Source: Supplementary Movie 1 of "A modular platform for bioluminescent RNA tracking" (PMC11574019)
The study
The authors build a bioluminescent RNA reporter. Two halves of a split NanoLuc luciferase are fused to the RNA-binding coat proteins MCP and PCP (the "RNA lantern"; the MCP half also carries a nuclear localization signal). They are designed to come together on a short RNA tag, M-3-P, and emit light when the substrate furimazine is present. No excitation light is used.

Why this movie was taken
It is a live-cell test on a model transcript during stress. HEK293T cells stably expressing the lantern were transfected with mCherry-β-actin carrying M-3-P in its 3′ UTR, and given 0.5 mM sodium arsenite and 30 µM furimazine. Single grey-scale panel: brightness is luminescence, intended to report the tagged RNA; mCherry fluorescence is not shown. 40× oil objective, EMCCD camera, continuous 90 s acquisitions; movies of this set last 40-60 min. The file has 29 frames; no clock is printed, and the exact delay between arsenite addition and the first frame is not stated. Scale bar 20 µm.

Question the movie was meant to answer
What do the level and distribution of the luminescence look like in these cells over time under arsenite?

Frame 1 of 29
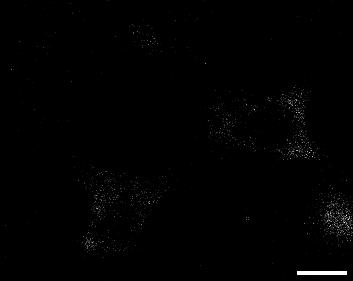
These HEK293T cells carry a two-part lantern: MCP and PCP each bring half of NanoLuc to the M-3-P tag in the 3′ UTR of mCherry-β-actin mRNA, where the halves join and oxidise furimazine to emit light. Light should therefore mark tagged transcript, although output also depends on substrate, oxygen and the amount of lantern, and unbound halves may contribute a little. The NLS should draw free MCP half into the nucleus, while exported mRNA carries assembled lantern into the cytoplasm.

The experiment adds arsenite. In other work this oxidative stress activates HRI, which phosphorylates eIF2α and stalls initiation [PMC5344523]; ribosomes run off, and the exposed mRNAs condense with G3BP1 into stress granules, usually within tens of minutes. The test is whether tagged RNA goes from dispersed to clustered.

For now the RNA signal is weak and mostly spread through the cell bodies. One cell, or closely apposed pair, glows around a dark centre, probably a nucleus with little assembled lantern, as expected for exported mRNA. A cell at the field's edge is brighter, probably reflecting uneven transfection. A barely detectable patch above them could be another weak cell or the end of a cell process. The lower-left cell has one brighter corner, perhaps thicker cytoplasm or an early cluster. The fine speckle is photon-limited and compressed, so it cannot be read as granules.

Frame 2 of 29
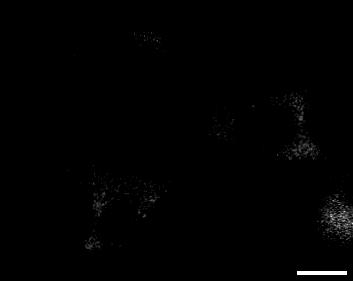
The tagged β-actin RNA has probably not yet been reorganised. Over what is likely one 90 s acquisition, the cells keep their positions and outlines, and the brightest RNA-rich areas persist: the right side of the ring-shaped cell or pair, the corner of the lower-left cell, and the cell at the field's edge. The fainter cytoplasm between them has dropped out, most clearly on the left of the ring. Because the edge cell still glows strongly, a general collapse of furimazine or oxygen supply is unlikely. The weak background also vanished, so compression has probably clipped the dimmest light, and RNA loss cannot be inferred.

The lower-left cell now shows a dark interior, probably its nucleus, consistent with assembled lantern being mainly cytoplasmic. One compact spot stands out in the ring's narrow right side. It could be an early RNA cluster, but the grain has coarsened in every cell, so it must persist before being called a granule.

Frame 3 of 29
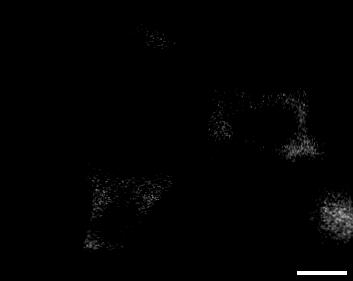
The cells may be starting to emit more light together, with the tagged RNA still dispersed and no convincing granules. Lantern output roughly doubles from the last acquisition in the ring, the lower-left cell and the edge cell. Some of that is clipped dim light returning, such as the ring's left side and upper rim, but the ring's right side and the edge cell are also clearly brighter than at the start. Furimazine entering the cells or more lantern assembling would act on all of them at once; one step is not yet a trend.

The compact spot in the narrow right side of the ring has not persisted: that strip is now an even band, so the spot was probably photon or compression noise rather than an RNA cluster. If arsenite has already begun to stall initiation, it has not yet visibly gathered this transcript.

The dark interiors persist in both the ring and the lower-left cell, strengthening the case that assembled lantern is mostly cytoplasmic. The ring's dark area spans over 20 µm, large for one HEK nucleus, so it may hold two nuclei or a gap between neighbours, although clipping of dim cytoplasm would also widen it. The edge cell shows no dark nucleus, probably because it is rounded and out-of-focus cytoplasmic light covers it.

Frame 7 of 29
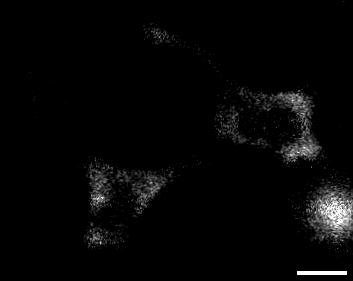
The cells are emitting more light together, by nearly the same factor. The ring, the lower-left cell and the edge cell each become a little over three times brighter over four acquisitions, about 6 minutes if continuous, and the faint upper patch brightens too. An equal gain in cells with different lantern levels probably reflects furimazine still entering or more halves assembling on the tag; newly made transcript would probably be slower, and brightness alone cannot separate these.

The extra light fills the same cytoplasm, completing the ring's lower rim, while the interiors stay much darker. The faint light inside the ring may be out-of-focus cytoplasm or weak nuclear signal. A thin process is now detectable between the upper patch and the ring. It was probably there before but too dim to see, and it makes the patch more likely to be the end of a protrusion containing tagged RNA than a separate cell.

There is still no clear stress-granule pattern. Small bright patches in the lower-left cell and the ring's lower right corner are only candidates until they persist.

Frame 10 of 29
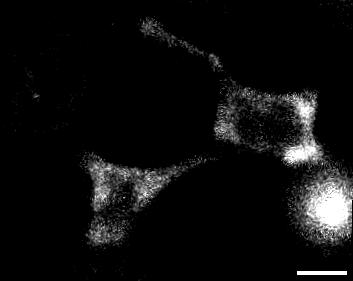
The rise in lantern output is continuing and steepening across every cell, with the largest step in the latest acquisition. The ring, lower-left cell and edge cell again gain by a similar factor, a little over two, as expected if a shared factor such as furimazine entry or lantern assembly is scaling up light from RNA already in place. A stress-driven change in transcript level or tag access remains possible.

The ring's right side, especially its lower corner, now stands out. That patch persists but is about 15 µm across, far larger than a typical stress granule, so it is probably thick, RNA-rich cytoplasm or an overlapping neighbour. The small bright patches in the lower-left cell have merged into a broad glow, weakening their case as granules.

The upper process now reads as continuous, with a swelling near the ring, and the lower-left cell's tapering arm is clearer. Both were faintly present before, so tagged RNA was probably already there. The edge cell's centre has crept 2-3 µm inward toward the ring's lower right corner. Its core is saturated, which widens the outline but would not by itself shift the centre, so this rounded cell is probably moving or spreading on that side.

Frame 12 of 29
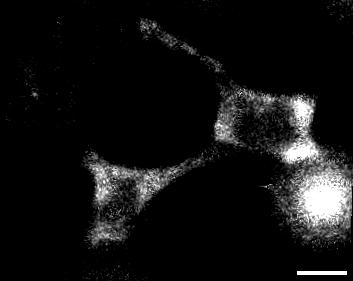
The edge cell keeps moving as well as brightening, and faster than before. Over two acquisitions, about 3 minutes if continuous, its bright core has moved 4-5 µm inward toward the ring's lower right corner, leaving a dimmer rim at the field's edge. Saturation alone would widen the core but not move it, while the neighbours stay nearly in place. A loosely attached, rounded cell could do this by rolling or changing shape, and arsenite need not be the cause.

Lantern output still climbs in the edge cell and the ring, but the lower-left cell and upper process have stopped brightening in the latest acquisition, so the shared rise is becoming uneven between cells.

The lower-left cell's arm now reaches the ring's near corner. Its path was partly visible before, so brighter RNA signal in an existing process is likelier than growth, and apparent contact does not show RNA exchange. Tagged RNA remains in broad cytoplasmic zones without persistent granules; the spike beside the edge cell appears only once and is probably noise.

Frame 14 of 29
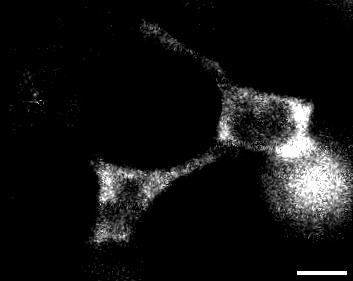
The edge cell is still moving inward, and its light is no longer building up. Its centre has shifted about 6 µm toward the ring's lower right corner, while the saturated core has broken into a dimmer, broader glow. A rounded, loosely attached cell rolling or lifting out of focus would spread its light this way. Local furimazine depletion or reduced lantern output could also dim it, but neither explains the movement. A field-wide supply failure is unlikely because the ring's right side stays bright and its lower left corner has brightened.

The lower-left cell has drawn in its outer upper corner by about 3 µm, and the ring's left edge has moved inward slightly. The upper process keeps its far end in place, so these are probably small shape changes rather than stage drift; arsenite could contribute, but ordinary motility would suffice.

The tagged RNA still fills broad cytoplasmic zones around dark interiors, with no persistent granules.

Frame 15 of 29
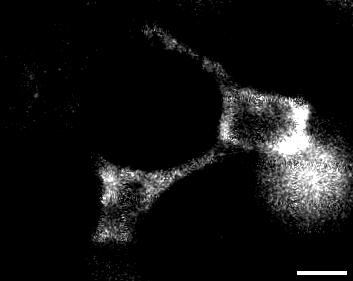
The edge cell is losing light while still drifting about 2-3 µm toward the ring. Its saturated centre has thinned to a grainy glow, but the ring is still brightening, so its dimming is not a general furimazine failure. The glow spans more than 35 µm, large for a rounded HEK cell, which supports it lying out of focus. Its outline mostly shifts rather than widens, however, so lower lantern output in this cell may also contribute. The lower-left cell dims by about a tenth too, so the cells' light curves have now parted.

The attached cells are slowly drawing in. The lower-left cell's outer edge moves inward by about 1 µm and the ring's right edge by roughly half that, continuing the small retractions of the last few acquisitions. The two edges move in opposite directions, so stage drift alone cannot explain both. Cortical tension or weakened adhesion could do this, with or without arsenite. The upper process now looks patchier, with two brighter stretches several micrometres long. These may be varicosities or uneven RNA signal, and need to persist before meaning anything. No compact granules stand out.

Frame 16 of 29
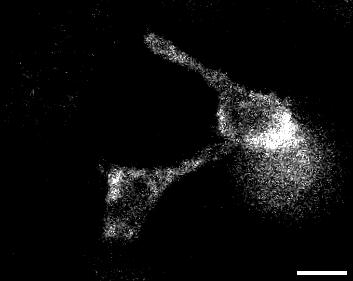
The attached cells look markedly contracted, but this step cannot be timed because the recording itself changes here. The ring loses its angular upper right corner, its right side lies 4-7 µm further in, and its outline rounds, while its left edge barely moves. The upper process's tip and the lower-left cell's outer edge have each drawn in 2-4 µm toward the ring, so stage drift cannot explain the pattern. Actomyosin tension overcoming weakened adhesion is likely, since both edges were already creeping inward. Arsenite could contribute: it made U2OS cell edges retract after about 30 minutes in other work [PMC3088712].

At the same moment the light becomes much grainier in every cell at matched brightness, which biology would not do. The exposure, gain or display scale was probably reset, perhaps with refocusing or a pause. The edge cell's glow is about 10 µm closer to the ring and much dimmer, while the upper process is about twice as bright and thicker. Neither change can be read as gain or loss of tagged RNA.

The process's two bright stretches have evened out, so they were not stable RNA-rich varicosities. The ring's bright mass follows its retracted corner, probably compacted, thicker cytoplasm rather than granules.

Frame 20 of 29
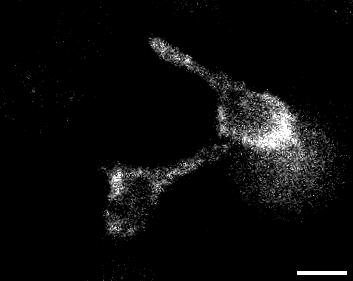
The attached cells now change only slowly. Over four acquisitions, about 6 minutes if continuous, the ring keeps nearly the same outline, its right side drawing in by 1-2 µm and its upper right shoulder smoothing, while the upper process's tip draws in by 2-3 µm. The lower-left cell's outer edge has almost stopped. The cells have probably reached a new balance of cortical tension and adhesion. Whether they got there in one sudden release or by a longer retraction is unknown, because the imaging conditions changed, perhaps with a pause, just before.

The edge cell has stopped travelling but keeps fading, by about 40%, mostly in the last two acquisitions. Movement therefore cannot explain this loss; deeper defocus or falling lantern output could. The imaging conditions are steady across this interval, so the decline is comparable between cells: the ring and lower-left cell lose roughly 10-15%, while the process holds up. It is uneven and does not by itself show RNA loss.

The lower-left cell's bright corner persists, but at nearly 10 µm long it is probably thick cytoplasm. Tagged RNA shows no persistent compact granules; small ones could be lost in the photon noise.

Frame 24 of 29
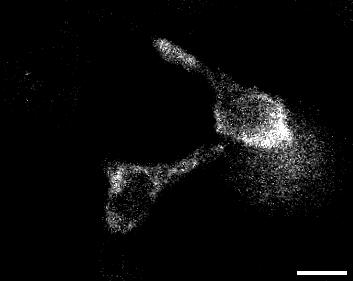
The cells are tightening slowly. The upper process's tip draws in another 1-2 µm and its far half stays bright and thick, while the neck joining it to the ring thins and dims. A retracting process under tension could pool cytoplasm, and the RNA in it, at its end this way. The lower-left cell's lower edge lifts by 1-2 µm, and its arm's tip shortens slightly, leaving a clearer dark gap before the ring. The earlier contact was therefore probably only apposition.

The ring's right side shifts inward about 2 µm and its rim closes around one rounded, faintly lit interior, which favours a single cell with a large nucleus over a gap between neighbours. The edge cell dims by only about a tenth more, so the decline in lantern output has slowed.

At least 35 minutes in by frame count, arsenite would often have produced stress granules: half an hour at the same dose did so in over 90% of BHK cells [PMC5344523]. No granules persist here, yet that is weak evidence against them. In arsenite-treated U2OS cells only about 3% of β-actin mRNA sat in stress granules [PMC3088712], a share that dispersed light would easily hide, and 90 s exposures would blur small moving ones.

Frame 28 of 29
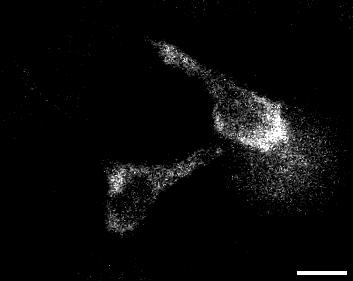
The cells are reshaping locally rather than contracting as a whole. The upper process draws its blunt, RNA-rich end about 2 µm toward the ring cell and, over the last three acquisitions, leaves a faint tapered point beyond it. That is probably a thin remnant still stuck to the substrate, like a retraction fibre, though a fine new extension would look similar. The neck has widened and filled in again, so the pooling I suggested in the process's end was at most temporary; cytoplasm probably still moves freely through it.

The ring cell becomes angular again: its upper edge straightens in line with the process, and its lower corner shifts a few micrometres downward and inward. Uneven cortical tension could do this, with or without arsenite.

Lantern output continues its slow decline, by about a tenth over these four acquisitions in the ring, the lower-left cell, the process and the edge cell alike. A similar loss everywhere again points to a shared factor such as furimazine being used up, though RNA loss in every cell is not excluded. At least 40 minutes in by frame count, tagged RNA still fills broad cytoplasm around dimmer interiors, with no persistent granules resolved.

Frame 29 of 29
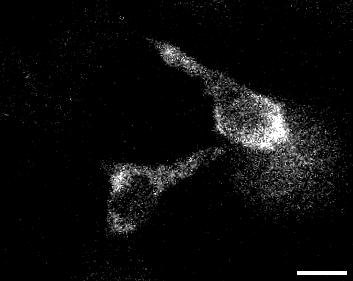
The system has barely changed over this last step, probably about 90 s. The ring cell's lower corner rounds off slightly and the upper process keeps its faint tapered point, so that structure is real, though the frames still cannot show whether it is a retraction fibre or a new extension. Every cell looks 15-30% brighter and weak background speckle returns with them. A rise this sudden, together with empty background, is probably clipped faint light reappearing in the last frame rather than more lantern or RNA.

Over the whole movie, lantern output first rose in all cells, nearly in step, then the edge cell and lower-left cell turned down while the ring still climbed. After the imaging conditions changed, output fell slowly in all of them. Light levels before and after that change cannot be compared, and furimazine supply, focus and tagged RNA level could each contribute, so this curve is not a direct RNA count. The cells drew in and reshaped throughout the second half. Tagged β-actin RNA stayed broadly cytoplasmic around dimmer, probably nuclear interiors. No persistent granules were resolved, but small or brief ones, or a translation block without visible clustering, cannot be excluded. Without untreated cells, arsenite's share remains unknown.

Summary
HEK293T cells carry a lantern designed to light when MCP and PCP bring the NanoLuc halves together on M-3-P-tagged mCherry-β-actin mRNA. Furimazine and oxygen also set the output. Times assume continuous 90 s acquisitions; from frame 16 they are minimum values.

At 0 min light was weak and cytoplasmic. It rose in every cell from about 3 min (frame 3), by nearly the same factor up to frame 10, probably as furimazine entered or lantern assembled. The lower-left cell levelled off at about 15-18 min (frames 11-13) and the rounded edge cell dimmed and spread from about 18 min, while the ring cell brightened until 21 min (frame 15). At frame 16 the imaging conditions or display scale changed, so levels before and after cannot be compared. Afterwards all cells declined slowly, the edge cell most.

The edge cell drifted toward the ring cell, visibly by frame 10. The edges of the attached cells crept inward from about frame 12, appeared much more retracted at frame 16, then reshaped slowly. The faint patch above is the end of the ring cell's own process. Through at least 42 min, tagged RNA signal filled cell bodies and processes around dimmer, probably nuclear interiors.

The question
This movie answers partly. Luminescence rose together in all cells, peaked at different times and then declined (frames 1, 7, 12, 15, 20, 28), but clipping, saturation and the break at frame 16 prevent a full time course. Other movies of the set, including CDK6 transcripts under arsenite, also rise over minutes, so the rise is probably not specific to β-actin. Distribution stayed broadly cytoplasmic and uneven, brightest on one side of the ring cell. No compact spots were clearly resolved as granules, so the movie does not demonstrate recruitment of this transcript to stress granules. A stationary spot over 1 µm wide and about five times brighter than its surroundings should have stood out, except in saturated cytoplasm; weaker or moving ones would not. In arsenite-treated U2OS cells only about 3% of β-actin mRNA was in stress granules [PMC3088712], so dispersed light is compatible with a normal stress response. With no untreated cells, untagged control or granule marker, neither the brightness changes nor the retraction can be assigned to arsenite or to RNA abundance.

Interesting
1. The ring cell's brightest cytoplasm stays on the side facing the edge cell, from the first minutes and after retraction (frames 3, 14, 20, 29). This could be polarised β-actin mRNA, known in fibroblasts through its 3′ UTR zipcode [PMC4342582], if this construct keeps one, but thicker cytoplasm or overlapping glow is likelier. Low confidence. Test: normalise to a cytoplasmic volume marker and compare zipcode mutants, with smFISH.

2. The ring cell's interior goes from nearly dark (frame 7) to faint (frame 14) and more clearly lit (frames 16-29). Clipping of dim light early on, the changed imaging conditions at frame 16 and out-of-focus cytoplasm over a rounding cell are likely; nuclear tagged RNA or unbound lantern, helped by the NLS on the MCP half, is possible. Low confidence. Test: unclipped optical sections with a nuclear dye, and lantern cells lacking M-3-P.

3. The attached cells retract while the ring cell's process survives and ends in a thin point (frames 12-29). Retraction is fairly certain, because opposite edges creep inward before the break; its suddenness at frame 16 is not established. Arsenite made U2OS cell edges retract after about 30 min [PMC3088712]; adhesion release here is a guess. Test: gap-free brightfield and paxillin imaging with or without arsenite and a ROCK inhibitor.

